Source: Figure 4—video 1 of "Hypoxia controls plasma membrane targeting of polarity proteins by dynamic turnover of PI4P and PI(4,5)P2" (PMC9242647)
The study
The authors image living Drosophila ovarian follicle epithelium and cultured human cells to study how low oxygen and low ATP affect the plasma membrane lipids PI4P and PIP2, and proteins that bind the membrane by charge. PI4KIIIα is a kinase that makes PI4P at the plasma membrane.

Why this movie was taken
It follows the polarity protein Lgl, which carries a positively charged membrane-binding motif, in a mosaic epithelium. Dissected ovaries were imaged by confocal microscopy in a gas chamber flushed with 0.5% O2/99.5% N2 (hypoxia), then normal air (reoxygenation). Green is Lgl::GFP, expressed from a knock-in. Magenta is RFP marking PI4KIIIα-RNAi cells; unmarked cells are wild type, serving as internal controls. Left panel: both channels; right panel: Lgl::GFP alone. The printed clock (hr:min:sec) runs from 00:00:00 to 00:48:50; the time of the gas switch is not stated, and the clock is white in the first frame and light blue in the last. No scale bar is visible.

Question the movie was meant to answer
Does knocking down PI4KIIIα change where Lgl::GFP is found, and when, during hypoxia and reoxygenation, compared with neighbouring wild-type cells?

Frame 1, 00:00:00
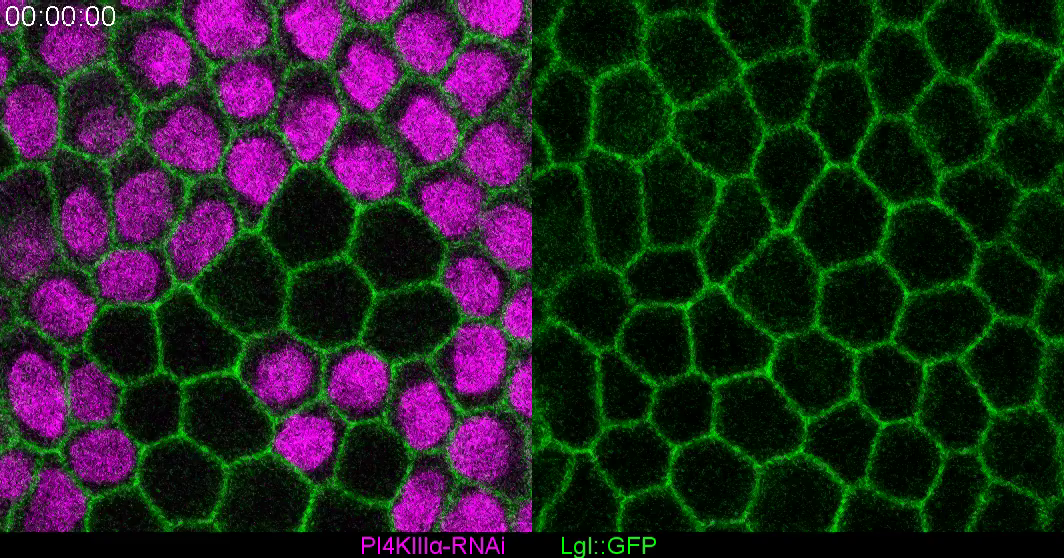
The follicle epithelium is a single sheet of polarized cells around the germline, and Lgl marks and helps maintain its basolateral membrane. Lgl has no membrane anchor of its own. From other work, its positively charged motif holds it to the inner leaflet by attraction to negatively charged lipids, including PI4P and PIP2, and aPKC phosphorylation neutralizes that charge to keep Lgl off the apical side. PI4KIIIα uses ATP to make plasma membrane PI4P, itself a precursor of PIP2, so falling ATP in hypoxia could strip the membrane of charge and release Lgl. The mosaic asks whether cells with less kinase lose Lgl sooner or recover it later than wild-type neighbours under the same gas.

At this moment Lgl is on the membrane in both genotypes: Lgl::GFP outlines nearly every cell and the interiors are dim, including RNAi cells, whose RFP fills mainly the nucleus. Knockdown therefore has not removed Lgl at the start, probably because residual kinase or other anionic lipids suffice. Borders between RNAi cells look somewhat fainter and more diffuse in places than those between wild-type cells, a modest difference. Each border contains two apposed membranes, so only borders between cells of like genotype report cleanly. The gas state cannot be read from this frame.

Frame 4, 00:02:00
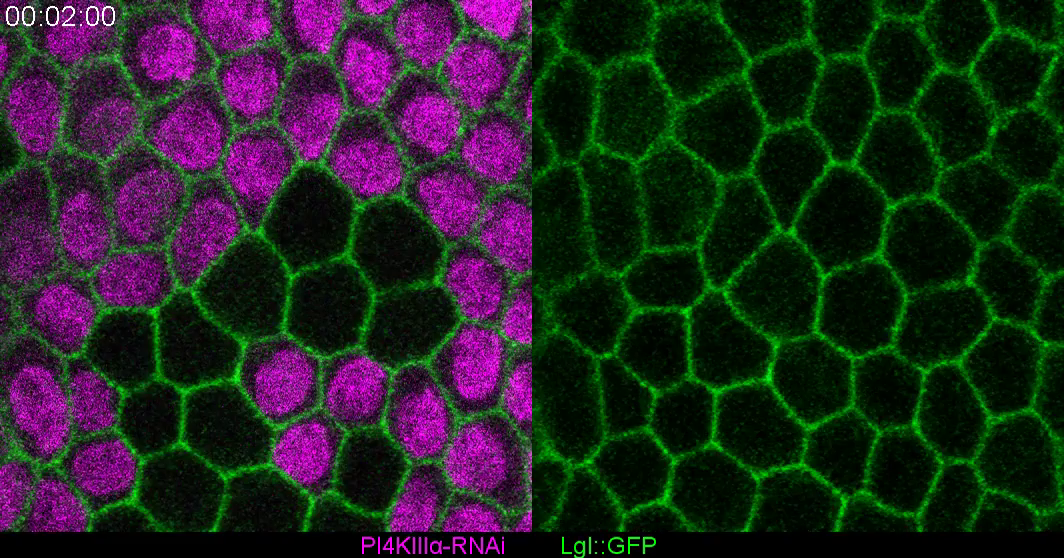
Lgl remains on the plasma membrane in both genotypes, but PI4KIIIα-RNAi cells are already loosening their hold while wild-type cells are not. Lgl::GFP still outlines every cell. Borders shared by two RNAi cells have lost about a tenth of their contrast, most in the cells above and left of the wild-type patch, where a cytoplasmic haze is growing, whereas wild-type borders are essentially unchanged. The inner leaflet therefore still carries enough negative charge to hold most Lgl, with the least margin where the kinase is depleted. The change is small, so a slight focal shift could contribute.

The RFP gives a second sign that the cells are under stress: it is leaving the nuclei. Nuclear RFP falls while cytoplasmic RFP rises, so the nucleus-to-cytoplasm ratio drops from nearly five to about three. Bleaching would dim both. If this RFP is held in the nucleus by energy-dependent import, ATP is probably already falling, which suggests that hypoxic gas has reached the cells even though the gas state is not shown.

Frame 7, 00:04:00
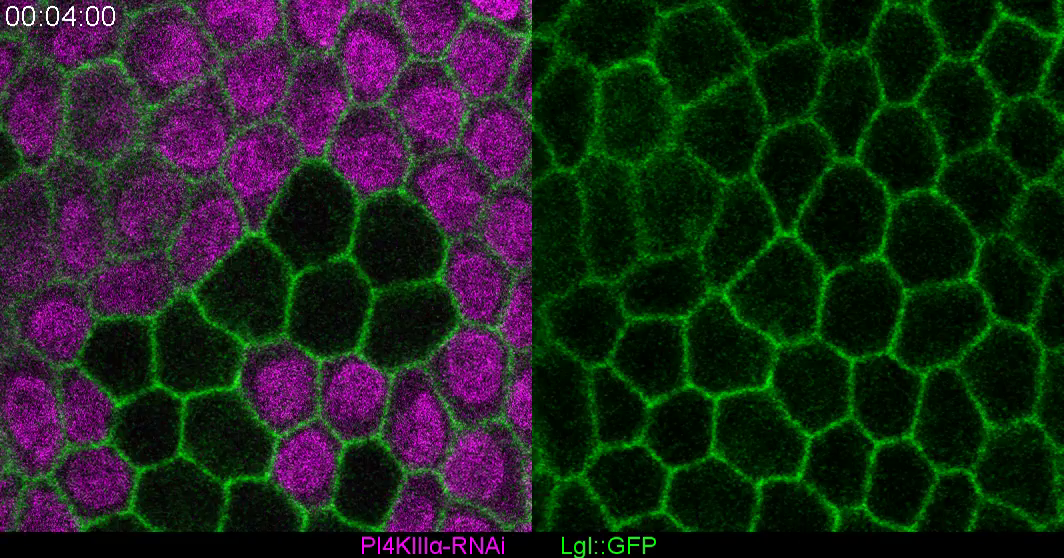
PI4KIIIα-RNAi cells are now clearly releasing Lgl, while wild-type cells are only beginning to. Borders shared by two RNAi cells have lost about a third of their starting contrast. The loss is greatest in the cells above and left of the wild-type patch, where borders blur and haze builds, and smaller elsewhere in the clone, where outlines stay fairly continuous. Borders between wild-type cells keep most of their strength and look continuous, with interiors only slightly brighter. That is the order expected when a kinase-poor cell has little reserve: PI4P and PIP2 are continually consumed, so a drop in ATP would thin the membrane charge there first.

Nuclear RFP keeps falling as cytoplasmic RFP rises, to a ratio of about two, so the cells' physiology is changing and the dimming is not simply bleaching. A small tilt of the sheet could exaggerate the difference between regions, but it would not move RFP from nucleus to cytoplasm. The falling wild-type borders and the RFP shift together suggest that hypoxia is under way.

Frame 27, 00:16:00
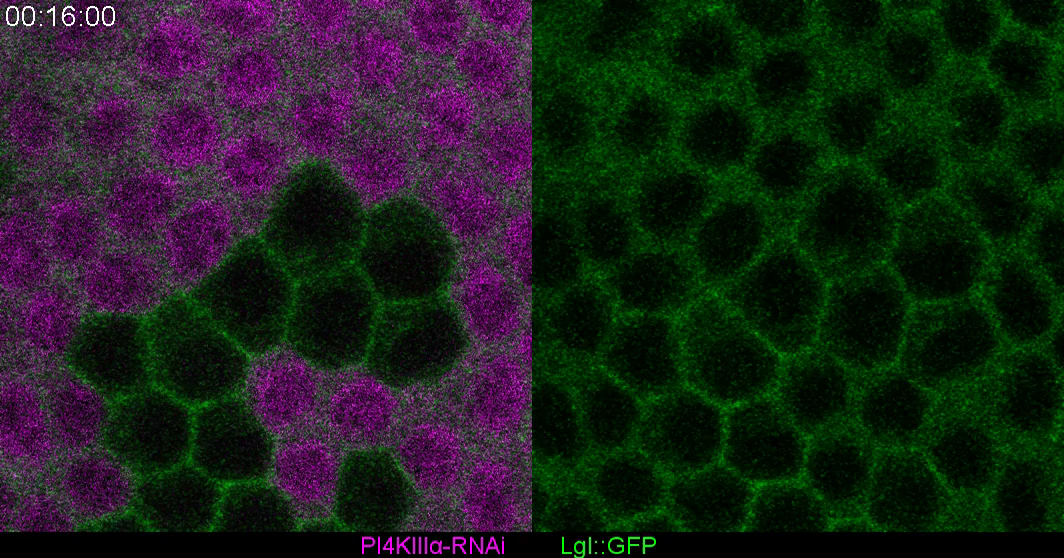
PI4KIIIα-depleted cells have now released almost all their Lgl, while wild-type neighbours are further behind but losing it too. RNAi borders have lost half their contrast by about 5 min and nearly all by 12–14 min, leaving a cytoplasmic haze around dark nuclei. Wild-type borders weaken over the same period rather than holding and then failing: they are visibly dimmer by 6 min, half gone by about 8–9 min, and retain about a quarter of their starting contrast at 16 min. Mean Lgl::GFP in the plane changes little in either genotype, so Lgl is redistributed rather than lost.

Because both genotypes share the same gas and focal plane, the lag supports a smaller PI4P/PIP2 reserve in RNAi cells, probably exhausted as ATP falls, though lipids and ATP are not measured here. RFP finishes moving out of the nuclei by about 8–10 min and then holds a low, steady nucleus-to-cytoplasm ratio, which could reflect failing energy-dependent nuclear import if it carries a nuclear signal. This plateau arrives well before wild-type cells finish releasing Lgl.

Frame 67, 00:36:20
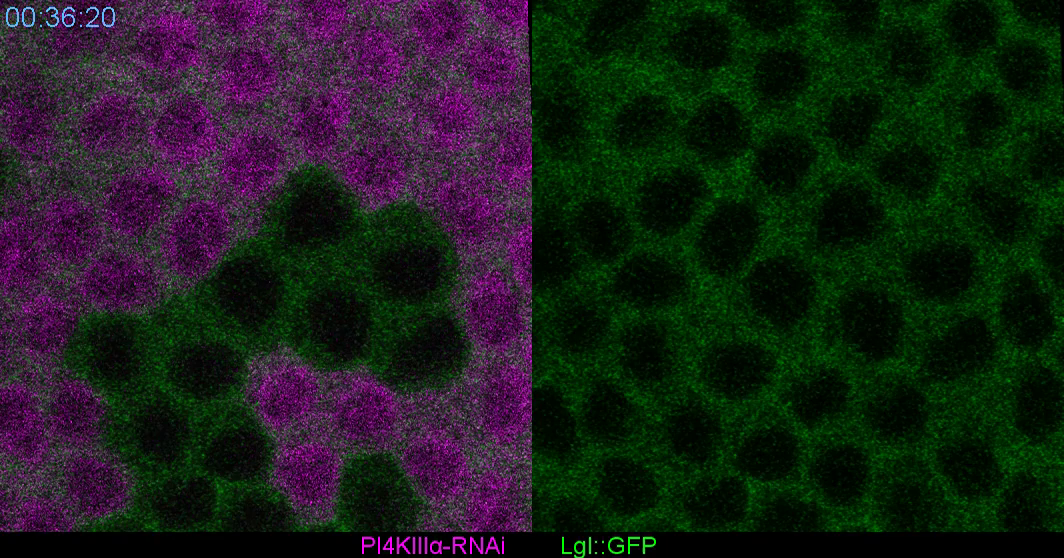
Wild-type cells have now lost their membrane hold on Lgl too, so both genotypes reach the same state by different timetables. Their shared borders weaken further by 20 min, survive only as faint fragments at 24 min and are gone by about 28 min, while Lgl::GFP fills the cytoplasm around dark nuclei. PI4KIIIα-RNAi cells, nearly emptied by 12–14 min, change little. Knockdown therefore makes release run about twice as fast rather than creating it. Normal kinase levels probably only delay the collapse, because the enzyme cannot maintain PI4P and PIP2 once ATP runs low. In a companion movie of unperturbed follicle cells, however, Lgl leaves the membrane while a PI4P reporter still marks it, so Lgl probably responds to PIP2 or to total charge rather than waiting for all PI4P to go. Increased aPKC phosphorylation could also release Lgl, but that needs ATP and does not readily explain the earlier loss in RNAi cells.

The clock's changed style at 36 min comes with a switch from 2-minute to 10-second sampling and probably marks the return to air. Neither genotype shows returning borders by 36:20, which is unsurprising if oxygen, ATP and then lipids must recover first.

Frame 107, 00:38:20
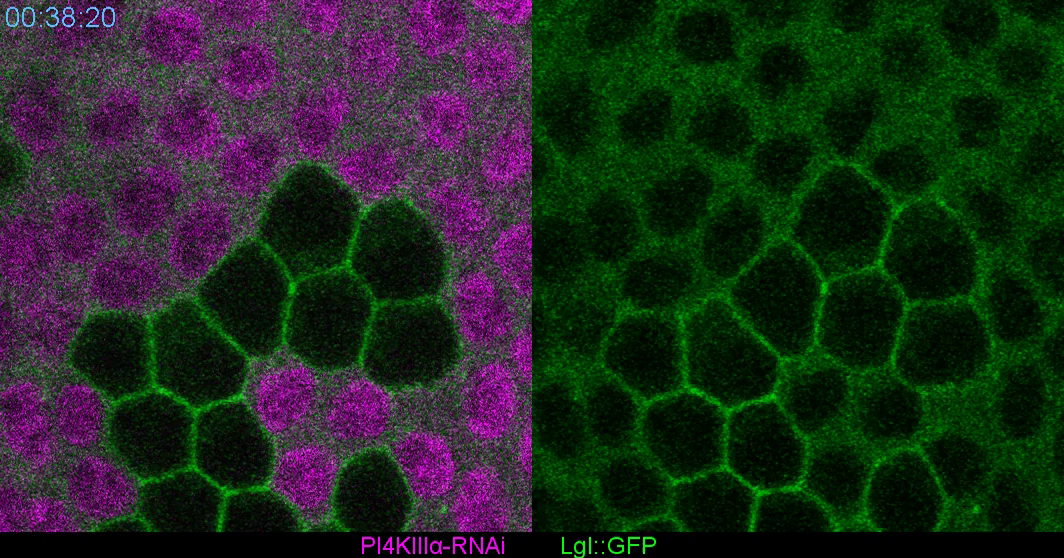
Wild-type cells have abruptly regained their membrane hold on Lgl, while PI4KIIIα-RNAi cells have not. Before any wide border return, the cytoplasmic haze brightens by about a quarter in both genotypes between 36:20 and 37:20, with little change in mean RFP. That is too fast and too general for new Lgl, and may be GFP regaining fluorescence as cell chemistry, such as pH, recovers. Borders then appear from about 37:00 in the lowest wild-type cells and reach the top of the patch by 38:20. Each border switches within roughly a minute, against more than ten minutes for release. Haze in wild-type cells clears as their borders brighten, so existing Lgl is being recaptured. The sweep probably follows oxygen or ATP returning in sequence across the tissue, and supports a switch to air around 36 min.

RNAi cells lying between recovered wild-type cells stay hazy, so local oxygen supply does not explain their lag. Mixed-genotype borders are fainter, as expected if only the wild-type membrane has reloaded. The likely limit is rapid PI4P and PIP2 resynthesis, which needs the kinase as well as ATP. RFP nuclei sharpen slightly, perhaps a hint that energy is returning to RNAi cells too.

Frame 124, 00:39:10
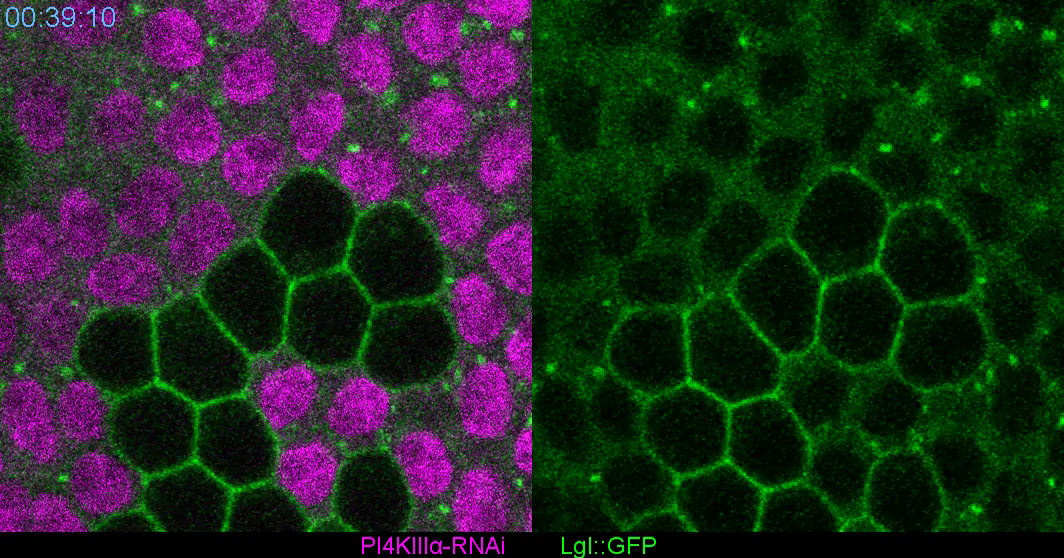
PI4KIIIα-RNAi cells have begun gathering Lgl again, but into scattered puncta rather than along the plasma membrane. A few tiny spots were already present near the lower side of the clone. From about 38:40 they multiply and brighten, spreading to RNAi cells above the wild-type patch, while those at upper left remain mostly diffuse. The cytoplasmic haze falls somewhat as puncta form, which suits redistribution of existing Lgl. Wild-type cells simply hold their sharp borders and form no obvious puncta.

RFP also concentrates strongly into nuclei, last at upper left, supporting the earlier guess that energy is returning to the clone. ATP alone therefore seems insufficient to refill the plasma membrane quickly when PI4KIIIα is scarce. The puncta may be internal membranes, such as Golgi or endosomes, where other PI4-kinases restore PI4P first and temporarily capture Lgl. Small patches of plasma membrane or protein clusters remain possible, since no organelle is marked.

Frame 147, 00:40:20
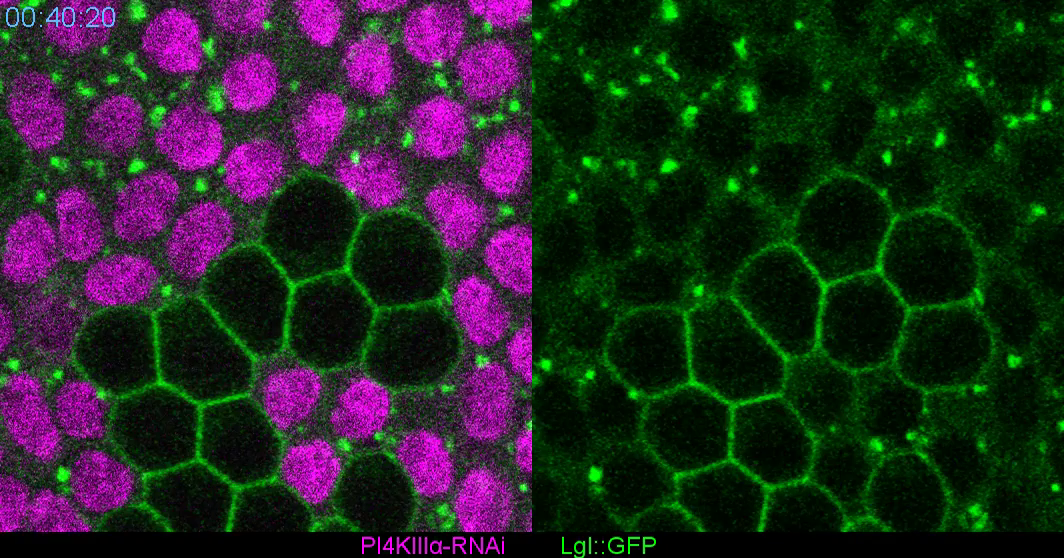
PI4KIIIα-RNAi cells are now concentrating Lgl at internal or cortical hot spots across nearly the whole clone, while their plasma membranes remain largely unloaded. The upper-left cells, diffuse at 39:10, gain puncta from about 39:30. Once formed, many puncta stay roughly in place and brighten, some becoming elongated, as the surrounding haze thins. That pattern fits free Lgl accumulating at fixed sites rather than new sites continually appearing.

The upper-left cells also retain more RFP in their nuclei as their puncta form, so both changes probably follow returning energy across the tissue. Wild-type cells keep continuous borders and no comparable puncta, so reoxygenation alone does not produce them. Probably ATP has returned, but too little PI4KIIIα leaves the plasma membrane a poor competitor for Lgl, which binds wherever negative charge recovers first. Elongated shapes would suit endomembranes, but also membrane patches seen edge-on or protein clusters; these frames cannot separate them.

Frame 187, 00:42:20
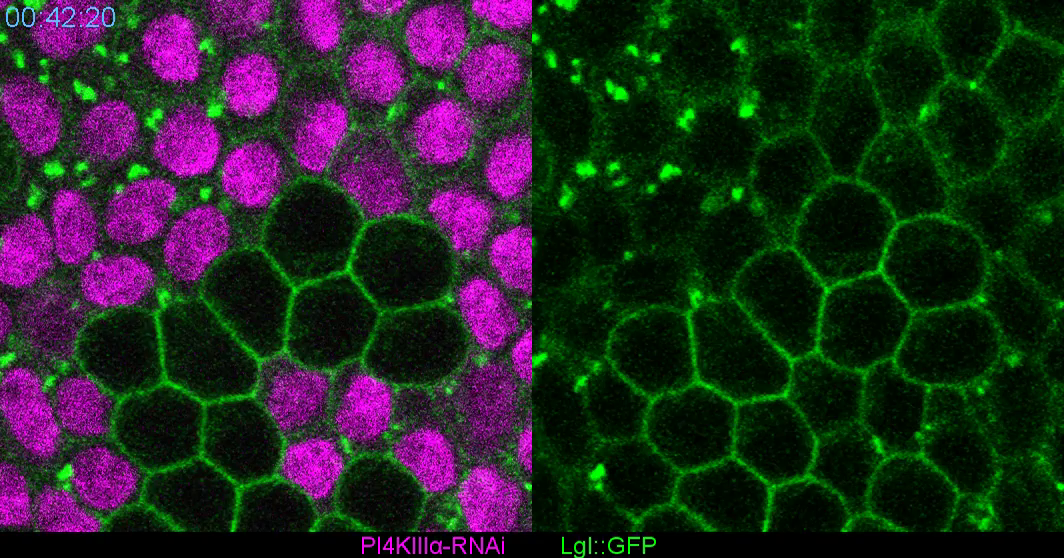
PI4KIIIα-RNAi cells are now reloading Lgl onto the plasma membrane, about four minutes after their wild-type neighbours. From about 41:20–41:40, faint continuous borders emerge among RNAi cells above and to the right of the wild-type patch, then strengthen by 42:20; those below it also gain outlines. Puncta shrink or disappear in these cells as haze clears, while upper-left cells keep bright puncta and few borders. This local exchange supports puncta as a temporary store that loses Lgl once the plasma membrane regains charge, though direct transfer is not seen. Knockdown therefore delays recovery rather than preventing it, probably because residual kinase rebuilds PI4P and PIP2 slowly.

Wild-type borders stay stable. Three RNAi cells touching the wild-type patch, one at its top and two below it, lose nuclear RFP they had regained, while neighbouring nuclei stay bright; a fourth, at the patch's left end, never refilled its nucleus. RFP in the surrounding cytoplasm does not rise in step and the average across each cell falls, so RFP is leaving the imaged plane or the cell rather than only spreading through it. Nuclear envelope breakdown at mitosis would fit poorly. Renewed failure of nuclear retention or a leak from damaged cells is more likely.

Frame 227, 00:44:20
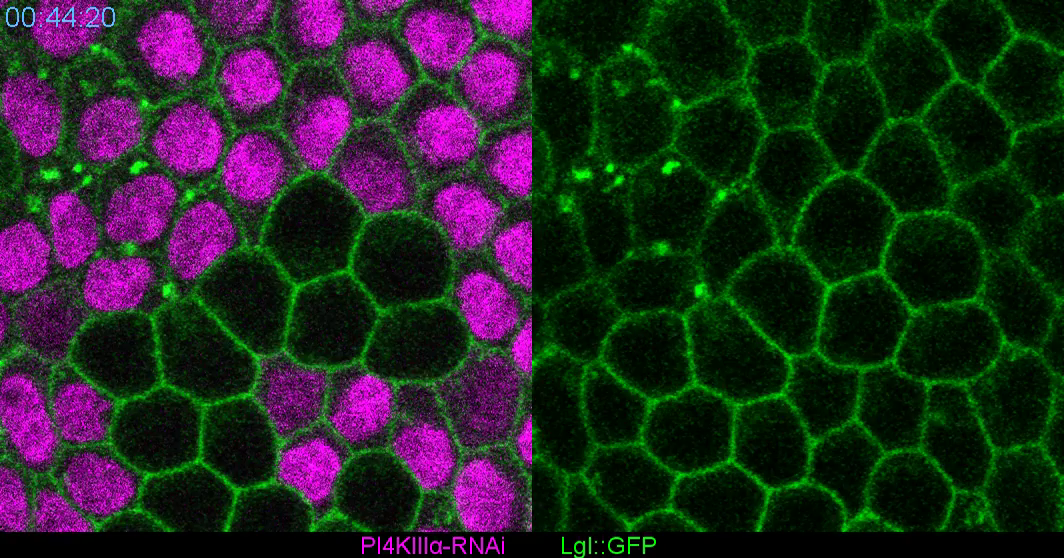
PI4KIIIα-RNAi cells have now reloaded Lgl onto the plasma membrane across most of the clone, some four to six minutes behind their wild-type neighbours. Above, right of and below the wild-type patch, RNAi borders become continuous by about 43:20 and then strengthen. The upper-left cells, last to form puncta, are also last to reload: faint borders emerge there from about 43:20 and join into outlines by 44:20. These outlines are still only about half as strong as wild-type ones, so refilling is well under way but not finished. Residual kinase is probably rebuilding PI4P and PIP2 slowly everywhere, with the same spatial delay seen as energy returned.

Puncta shrink or fade as these borders fill, reinforcing the idea of a temporary Lgl store. Several prove to lie on or beside the emerging borders, which makes cortical patches or endomembranes close to the membrane more plausible than before. Wild-type borders persist, slightly dimmer. The RNAi cells with weak nuclear RFP keep losing it without rounding or dividing, yet they regain Lgl outlines like their neighbours, so whatever releases RFP does not stop the membrane from recharging.

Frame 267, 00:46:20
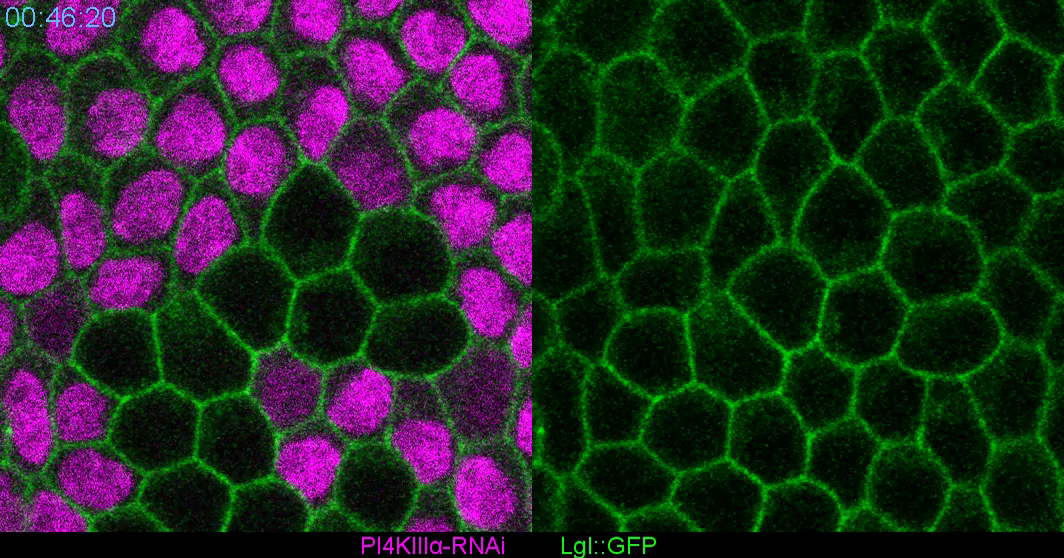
PI4KIIIα-RNAi cells have now emptied their last Lgl stores and rebuilt a continuous Lgl outline throughout the clone. In the upper-left cells, puncta shrink and dim more or less in place from 44:40, leaving small remnants by 45:40 and almost none by 46:20, while the surrounding borders become continuous. Nuclei there stay in focus, so the puncta have not simply left the imaging plane. Their dissolution within about two minutes argues against stable protein aggregates and favours reversible binding. Probably, as residual kinase rebuilds PI4P and PIP2, the large plasma membrane outcompetes these sites for Lgl.

The two genotypes now have the same pattern of Lgl but not yet the same amount on the membrane: RNAi borders reach about 70% of wild-type contrast, against roughly 85% at the start. Wild-type borders remain continuous but have eased down from their peak soon after reoxygenation. Knockdown has thus slowed recovery, not blocked it, with the slowest cells regaining outlines roughly eight minutes after wild-type. The RNAi cells that lost nuclear RFP still have not rounded or divided, and their RFP continues to fall.

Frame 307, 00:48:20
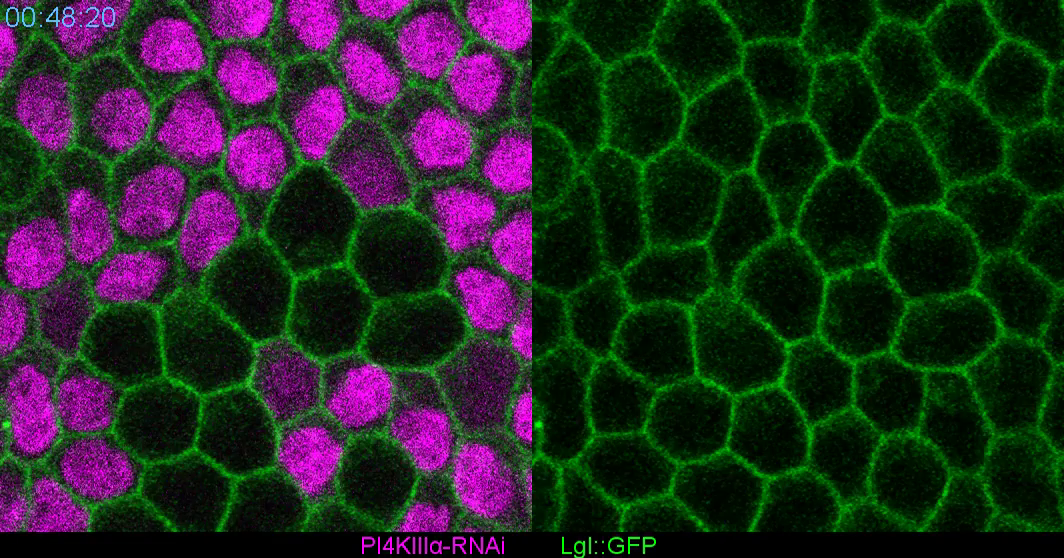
PI4KIIIα-RNAi cells are still topping up their plasma membrane with Lgl, and the two genotypes are converging from opposite sides. RNAi outlines are continuous everywhere and gain roughly another tenth in contrast over these two minutes, with the upper-left cells now level with the rest of the clone. Wild-type borders, which rose slightly above their starting strength soon after reoxygenation, have drifted back to about that level or a little below, with slightly brighter interiors. This could be an overshoot in membrane charge relaxing, but a small focal shift is also possible, and it is too modest to read as renewed release.

The puncta do not return, apart from one persistent spot at the left edge, which suits a store used only while the plasma membrane lacked charge. Residual kinase therefore probably suffices to approach the resting state once ATP is plentiful; its shortage shows mainly when the pool is being drained or rebuilt. Lipid levels themselves remain unmeasured. The RNAi cells that lost nuclear RFP still neither round nor divide, so mitosis is unlikely. Two of them now contain less RFP than in hypoxia, when it was also spread out, which suggests net loss from the cell, yet their Lgl outlines are intact.

